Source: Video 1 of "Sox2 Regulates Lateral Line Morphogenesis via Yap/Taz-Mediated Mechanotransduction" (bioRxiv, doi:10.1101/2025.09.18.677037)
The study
The authors use zebrafish mutants, overexpression, drugs and laser cuts to ask how Sox2 acts in the posterior lateral line. This sensory system arises from the primordium, a group of cells that migrates along the trunk towards the tail tip and leaves behind rosette-shaped cell clusters, which mature into sensory organs called neuromasts (numbered L1, L2, L3 and so on).

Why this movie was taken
It compares living embryos with and without Sox2. Top panel: wild type (WT). Bottom panel: sox2-/- mutant. Both carry cldnB:lynGFP, which labels the membranes of all lateral line cells; it is shown in inverted grey, so darker means more GFP. The two embryos were filmed at separate stage positions and stitched together for display. Each frame is a maximum intensity projection. Imaging was every 1 min from 25 hours post-fertilization; the printed clock runs from 0 to 498 min. Scale bar 200 µm. L2 and L3 labels mark neuromasts.

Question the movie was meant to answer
How do primordium migration and the deposition of its trailing cells compare between the wild-type and sox2-/- embryos?

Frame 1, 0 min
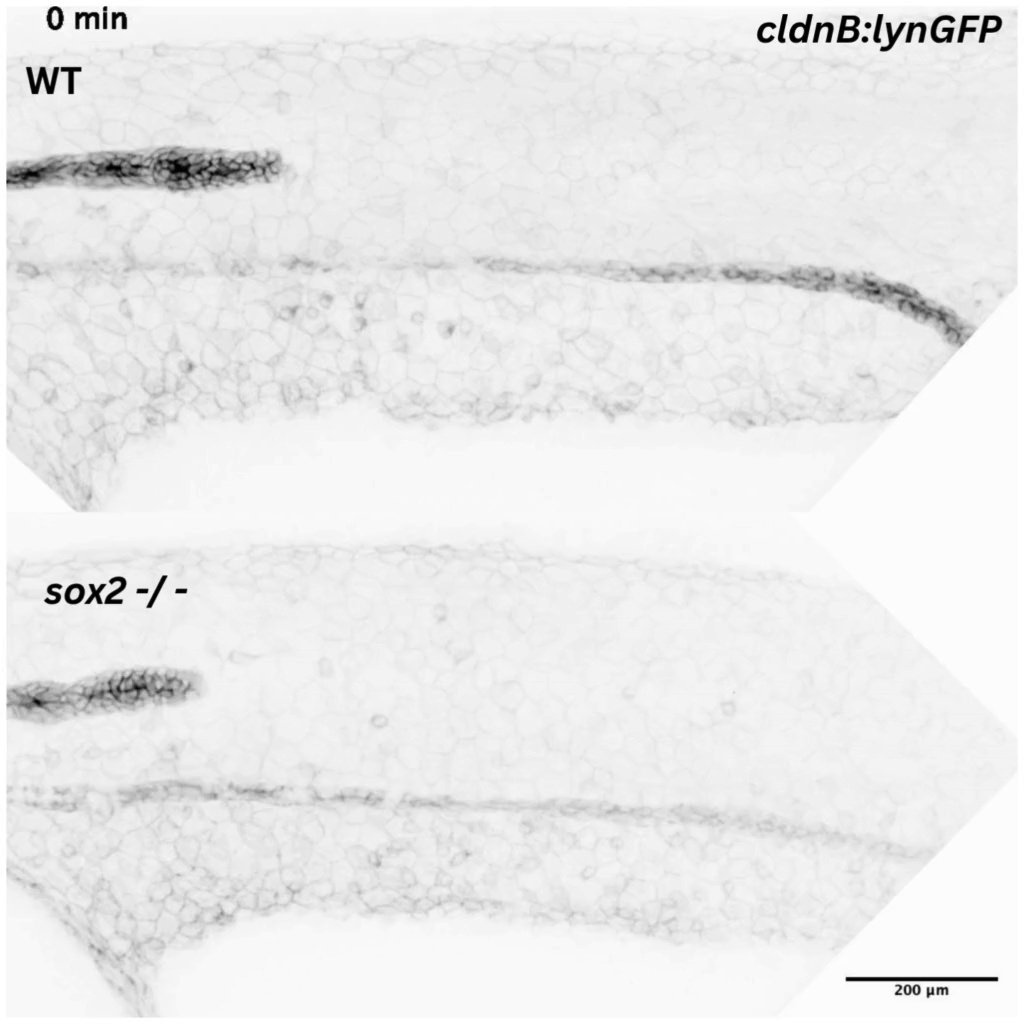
The posterior lateral line primordium is a cohesive group of epithelial cells that travels under the skin towards the tail tip, seeding sensory organs as it goes. From other work, its cells follow a stripe of Cxcl12a using Cxcr4b, while Cxcr7b at the rear removes the ligand and keeps the gradient self-generated. Wnt activity maintains the leading cells; Fgf signalling behind them drives apical constriction into rosettes, which slow down and are deposited as proneuromasts, linked by a thin chain of interneuromast cells. The experiment asks whether this migration and deposition change without Sox2.

At 25 hpf both primordia are already on the trunk, their tips pointing tailward. lynGFP outlines tightly packed cells, and dense membrane foci behind each tip probably mark constricted apices at rosette centres. So the mutant can build a compact primordium with rosette-like order. Its tip lies less far past the start of the yolk extension than the wild-type tip, but one frame cannot separate slower migration from a difference in stage. No separated neuromast is visible yet in either embryo.

The deeper labelled tube, bending ventrally in the wild type, is almost certainly the pronephric duct, which also expresses this transgene; the faint polygons are skin cells.

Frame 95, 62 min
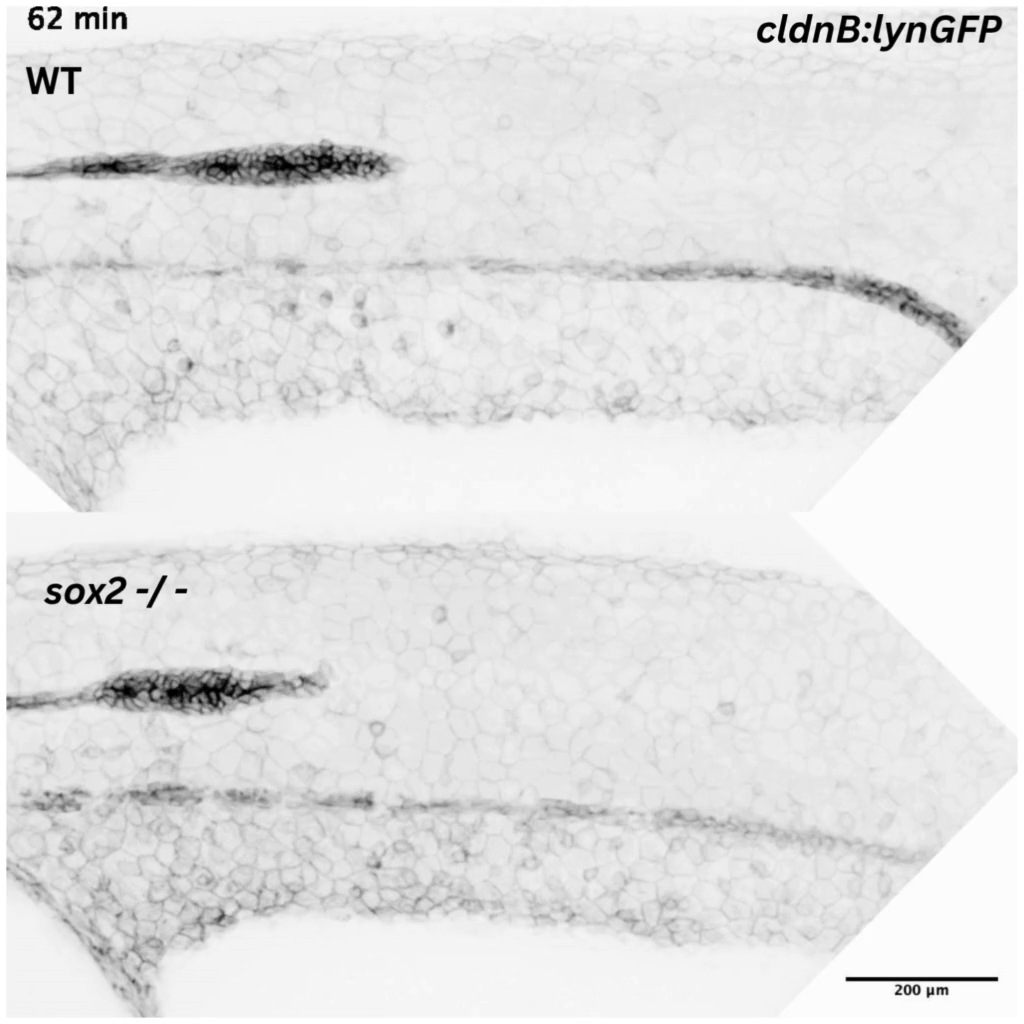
Both primordia are migrating tailward, and so far loss of Sox2 has not slowed the leading edge: by the scale bar, the wild-type tip advances roughly 150 µm in 62 min and the mutant tip at least as far. The mutant's lag at the start therefore probably reflects stage or earlier events.

The rears behave differently. In the wild type, a compact cluster lags behind a narrowing neck, probably a proneuromast beginning to be deposited, although it still moves about 115 µm. In the mutant, a rear group with its own dense focus starts out marked off by a shallow waist, but it closes up with the body by about 30–40 min and now sits at its back, ahead of a thin trailing cord. These trailing cells are keeping up rather than being left behind, through loss of Sox2 or an earlier stage.

The wild-type tip tapers briefly around 20 to 30 min and becomes broad again, while mutant leaders draw out into a narrow strand that persists from about 42 min. Leaders are probably outpacing followers; since both fronts taper, poorer cohesion without Sox2 cannot be inferred from one embryo.

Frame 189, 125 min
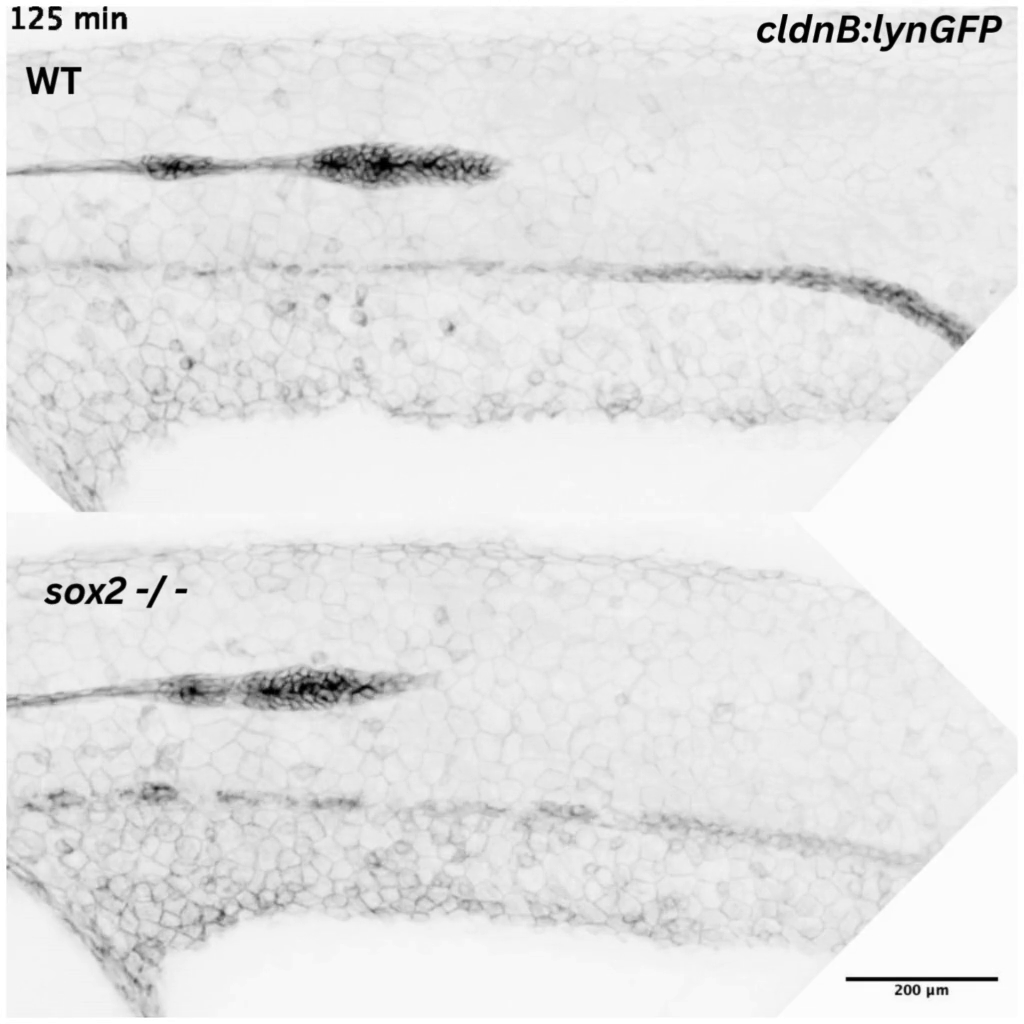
The wild-type primordium is now leaving its first proneuromast of this movie. The neck behind the body has thinned since about 70–80 min, and the rear cluster slows from nearly 1.9 to about 0.8 µm/min while the body moves on, stretching the neck into a thin chain, probably of future interneuromast cells. From other work, mature rosettes lose chemokine-driven motility as they leave the Wnt-active front.

The sox2 mutant starts the same process later: by 125 min a rear cluster with a dense membrane focus, probably a rosette centre, is set off by a slight constriction but still attached. Rosette formation and the first step of deposition therefore do not strictly need Sox2; the delay may reflect stage.

Both tips advance roughly 140 µm, so leader speed remains similar. The mutant's narrow strand did not last: followers filled it by about 82–93 min, before the front tapered again, so this looks like a repeated stretch and refill rather than a loss of cohesion.

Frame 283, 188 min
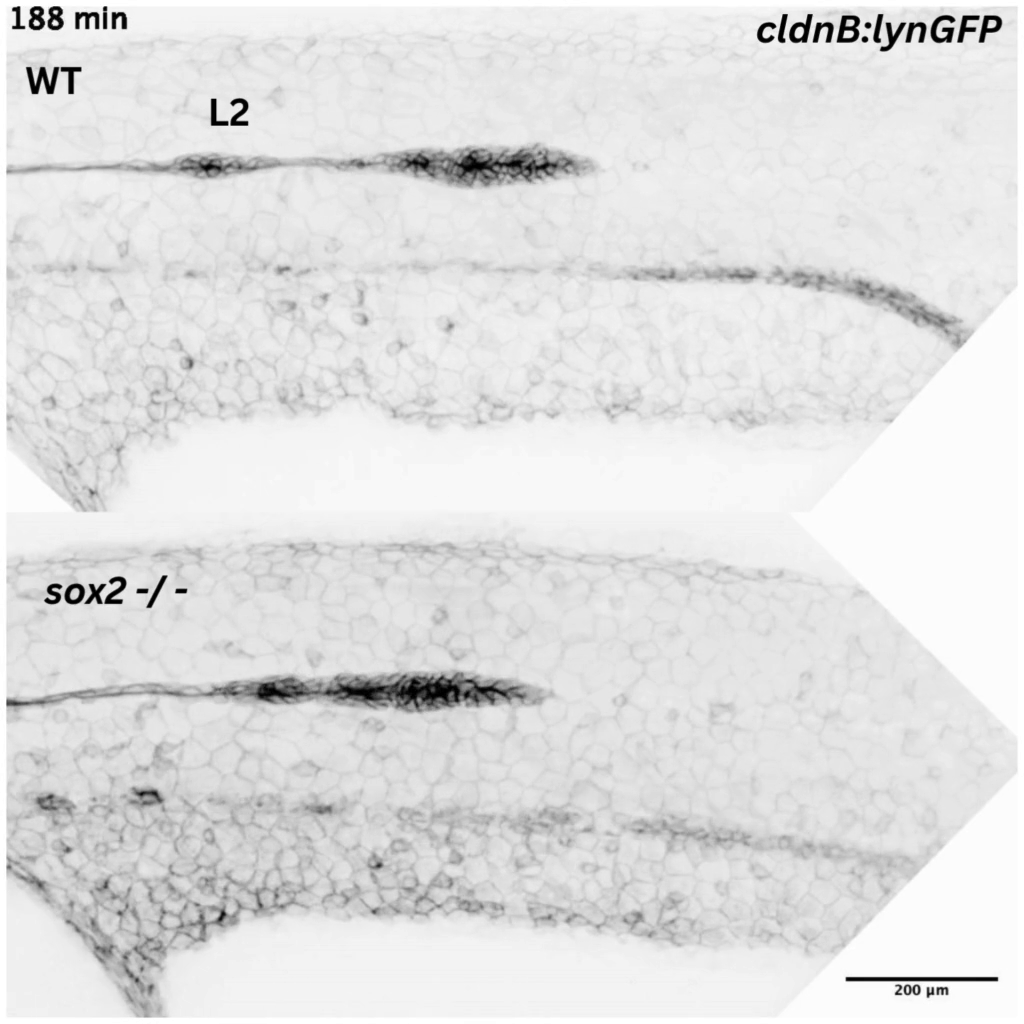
The two embryos now differ mainly in how readily the rear lets go. In the wild type the first deposited cluster, labelled L2, is clearly separated, and the primordium pulls further ahead as the chain of cells between them lengthens. L2 has not stopped, though: it creeps roughly 45 µm tailward while the tip covers about 125 µm. It is probably losing motility gradually, or being pulled along by the chain.

In the sox2 mutant, the rear cluster stays attached and travels about 110 µm, against about 150 µm at the tip. It lags only slightly, so the whole group lengthens without a thin neck forming. Several dense membrane foci along it suggest rosettes still assemble. Release, rather than rosette formation or leader speed, is therefore what looks delayed. Rear cells may stay motile or adhesive for longer without Sox2, but a stage difference remains possible. The mutant front also fills out again, so its taper is once more temporary.

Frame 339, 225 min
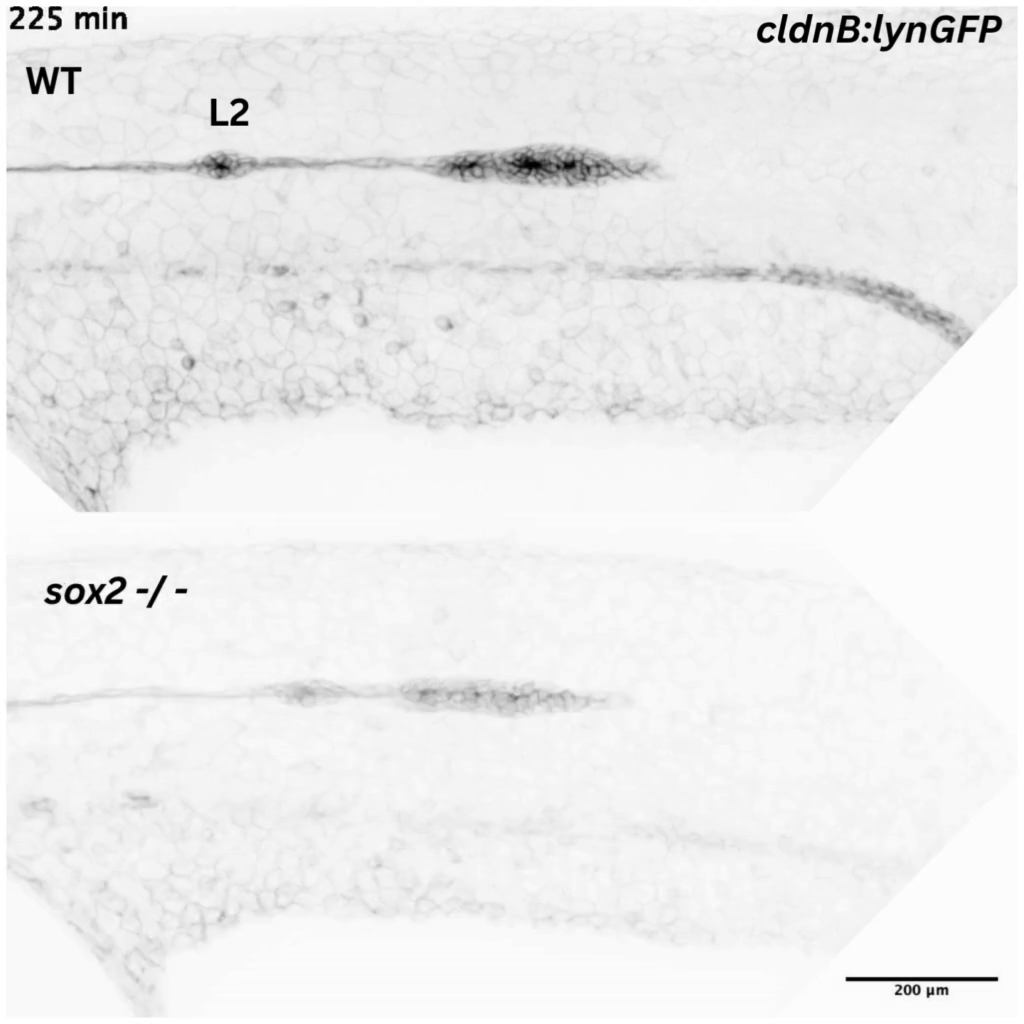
The sox2 mutant is now letting go of its rear cluster, so release is late rather than blocked. The cluster advances about 45 µm in 37 min, roughly 1.2 µm/min against about 1.7 before, while the primordium's rear edge moves about 95 µm and its tip about 105 µm. A neck opens between them from about 205 min and is down to a narrow link by 225 min, a state the wild type reached roughly 150 min earlier. At the start the mutant tip lagged by only about 80–85 min of migration, so stage alone may not explain the whole delay, although one pair of embryos cannot prove this. The cells left in the neck are probably future interneuromast cells, and the trailing cells can evidently lose motility without Sox2.

In the wild type, L2 creeps only about 15 µm while the tip gains about 90 µm, and it changes from an elongated cluster to a compact, round one with a dense centre. It is probably consolidating its rosette as its outer cells join the chain.

The mutant's skin and pronephric duct fade together with its primordium at 225 min, which points to imaging rather than GFP loss.

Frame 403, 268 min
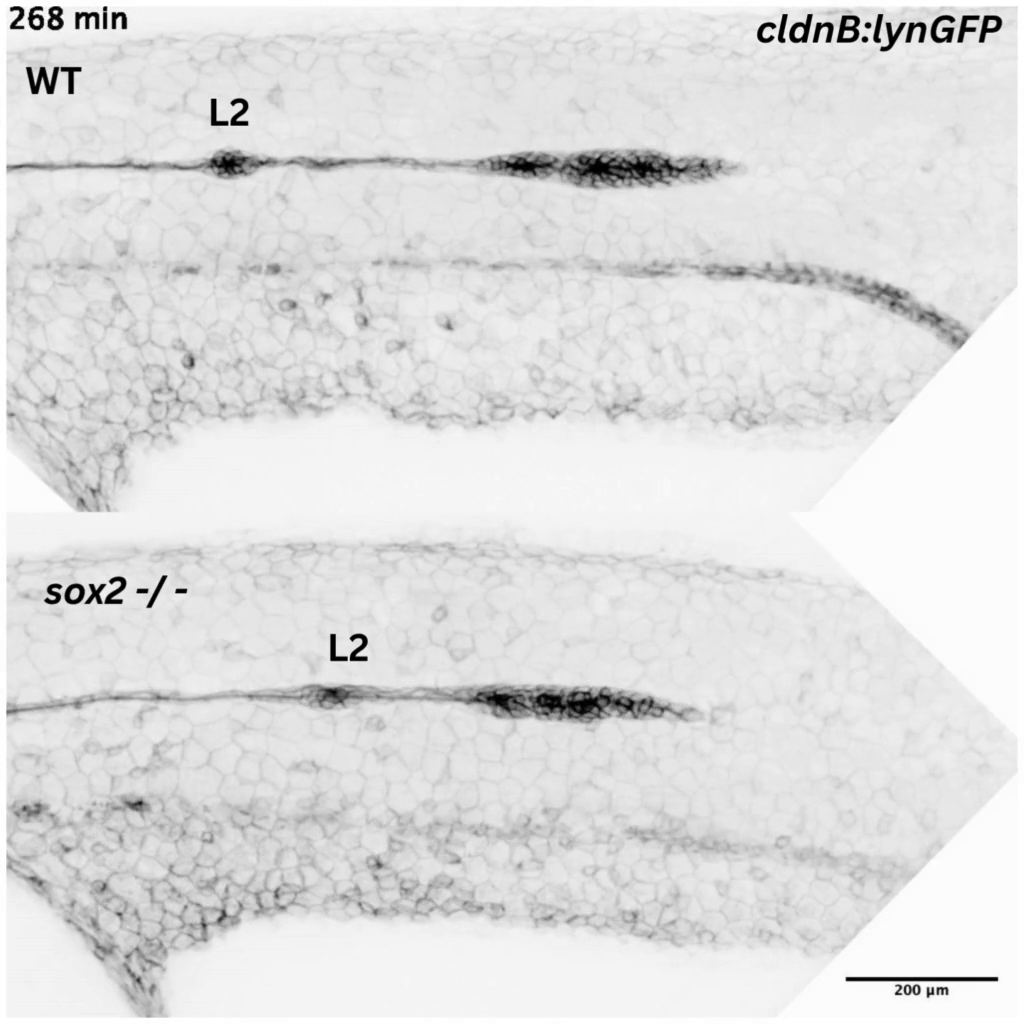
The sox2 mutant has now released L2, but this cluster is still settling. It drifts about 30 µm tailward in 43 min, roughly 0.7 µm/min, while the primordium's rear edge moves about 100 µm and the neck roughly doubles to about 160 µm. L2 keeps a dense focus, probably its rosette centre, yet stays slimmer and more spindle-shaped than wild-type L2, which creeps only about 10 µm. Fewer cells may have been retained, or compaction may simply be later.

Measured from the start of the yolk extension, mutant L2 lies roughly 80 µm further tailward than wild-type L2, although its primordium tip lags. A simple stage delay should not shift the deposition site, so this favours trailing cells migrating for longer without Sox2.

The wild-type primordium is already preparing its next deposit: its rear edge advances about 60 µm against 105–110 µm at the tip, and a constriction sets off a rear cluster. The mutant tip keeps the same pace.

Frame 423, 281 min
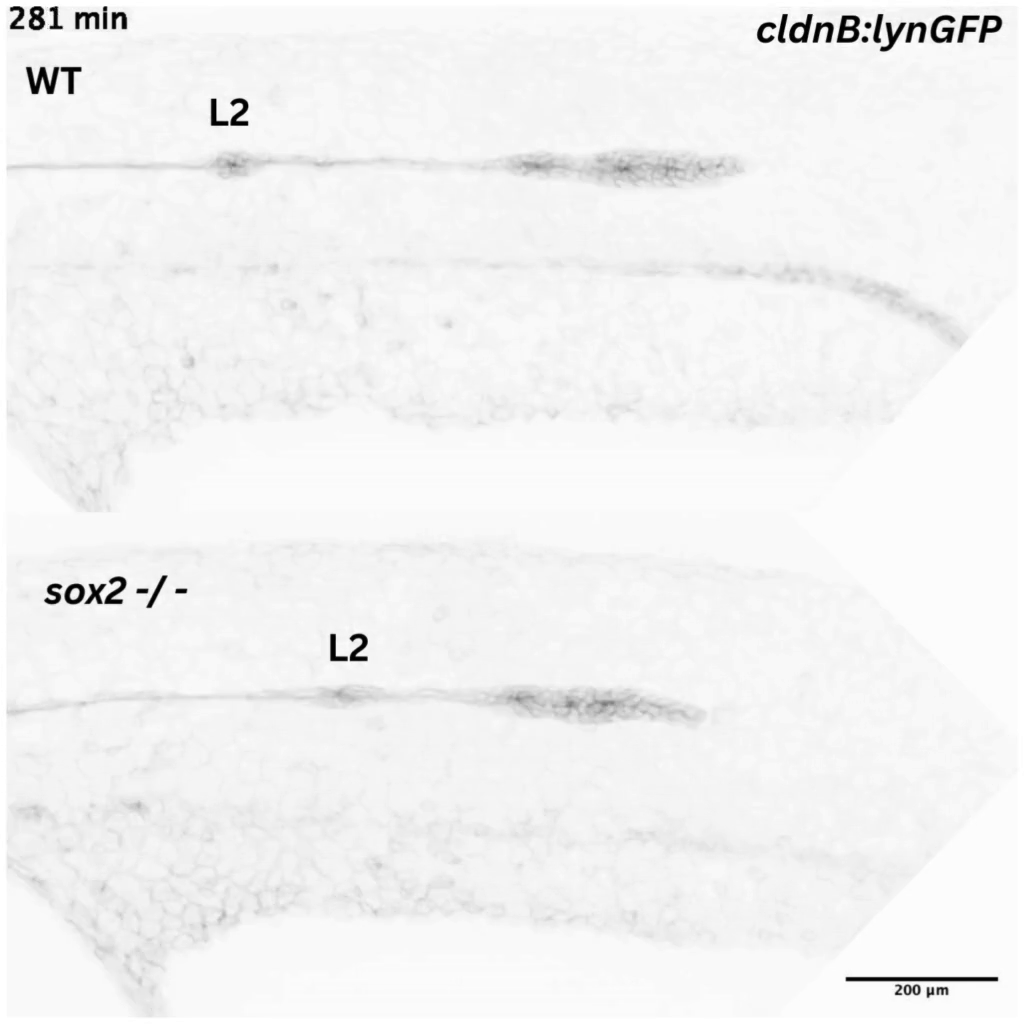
In both genotypes the leading edge has paused while followers keep moving. The wild-type and mutant tips gain only about 5 µm between roughly 270 and 280 min, yet the main bodies move about 25–30 µm tailward over the 13 min, so the thin leading projections seen at 268 min fill in. This looks like a stretch-and-refill cycle that does not need Sox2. In the mutant, cell division probably contributes: the cell at the very tip rounds up from about 270 min, and by 280 min small rounded cells lie side by side in its place, as expected after mitosis. A rounded leader should lose its grip and stop crawling while it divides.

The wild-type primordium is still preparing its next deposit: the rear cluster advances only about 15 µm, deepening the constriction ahead of it. The mutant's rear cells keep up with the body and show no comparable split. Mutant L2 still drifts roughly 10–15 µm while wild-type L2 barely moves, consistent with its trailing cells losing motility late.

The abrupt dimming at 281 min affects both embryos, including skin and duct, so it is not GFP loss.

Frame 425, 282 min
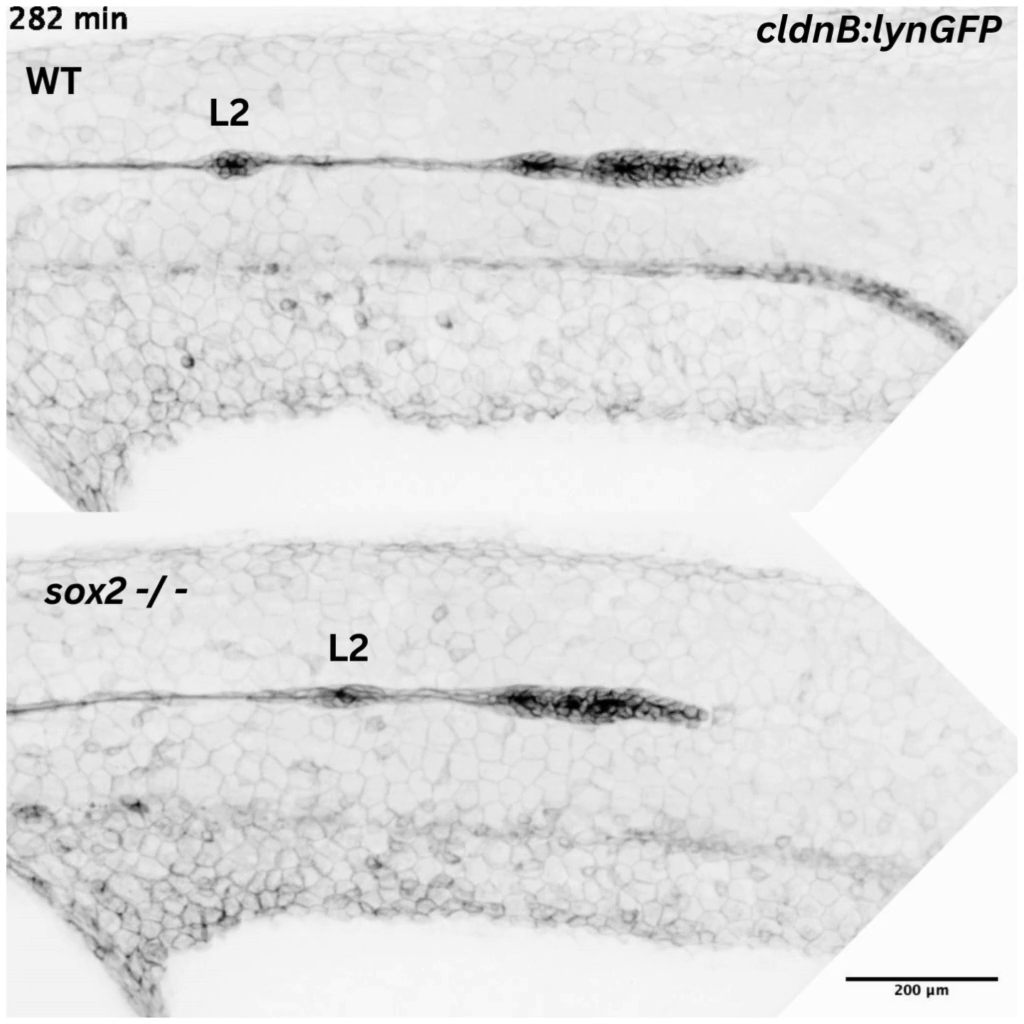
Neither primordium moves measurably in this one-minute step, as expected at roughly 2 µm/min. Membrane signal returns together in lateral line, skin and duct, so the cells did not change their GFP.

The recovered signal shows that the leaders' pause in the mutant is real: its tip still lies within about 5 µm of where it stood at 268 min. Small rounded cells sit side by side there, in place of the single rounded cell seen a few minutes earlier, which supports a recent division of a leader. In the wild type, faint leading membranes reach about 15 µm past the tip visible in the dim frame, so its front is probably extending again.

Tissue organization is clearer too. The wild-type rear cluster, with its own dense focus, is pinched off from a body holding further foci. The mutant body also has about three foci, probably rosette centres, but no comparable constriction, so rosettes appear to assemble without Sox2 while separation lags. Mutant L2 has a single focus flanked by elongated cells that merge into a multi-stranded chain, whereas wild-type L2 is rounder; its cells are probably still compacting, or fewer were retained.

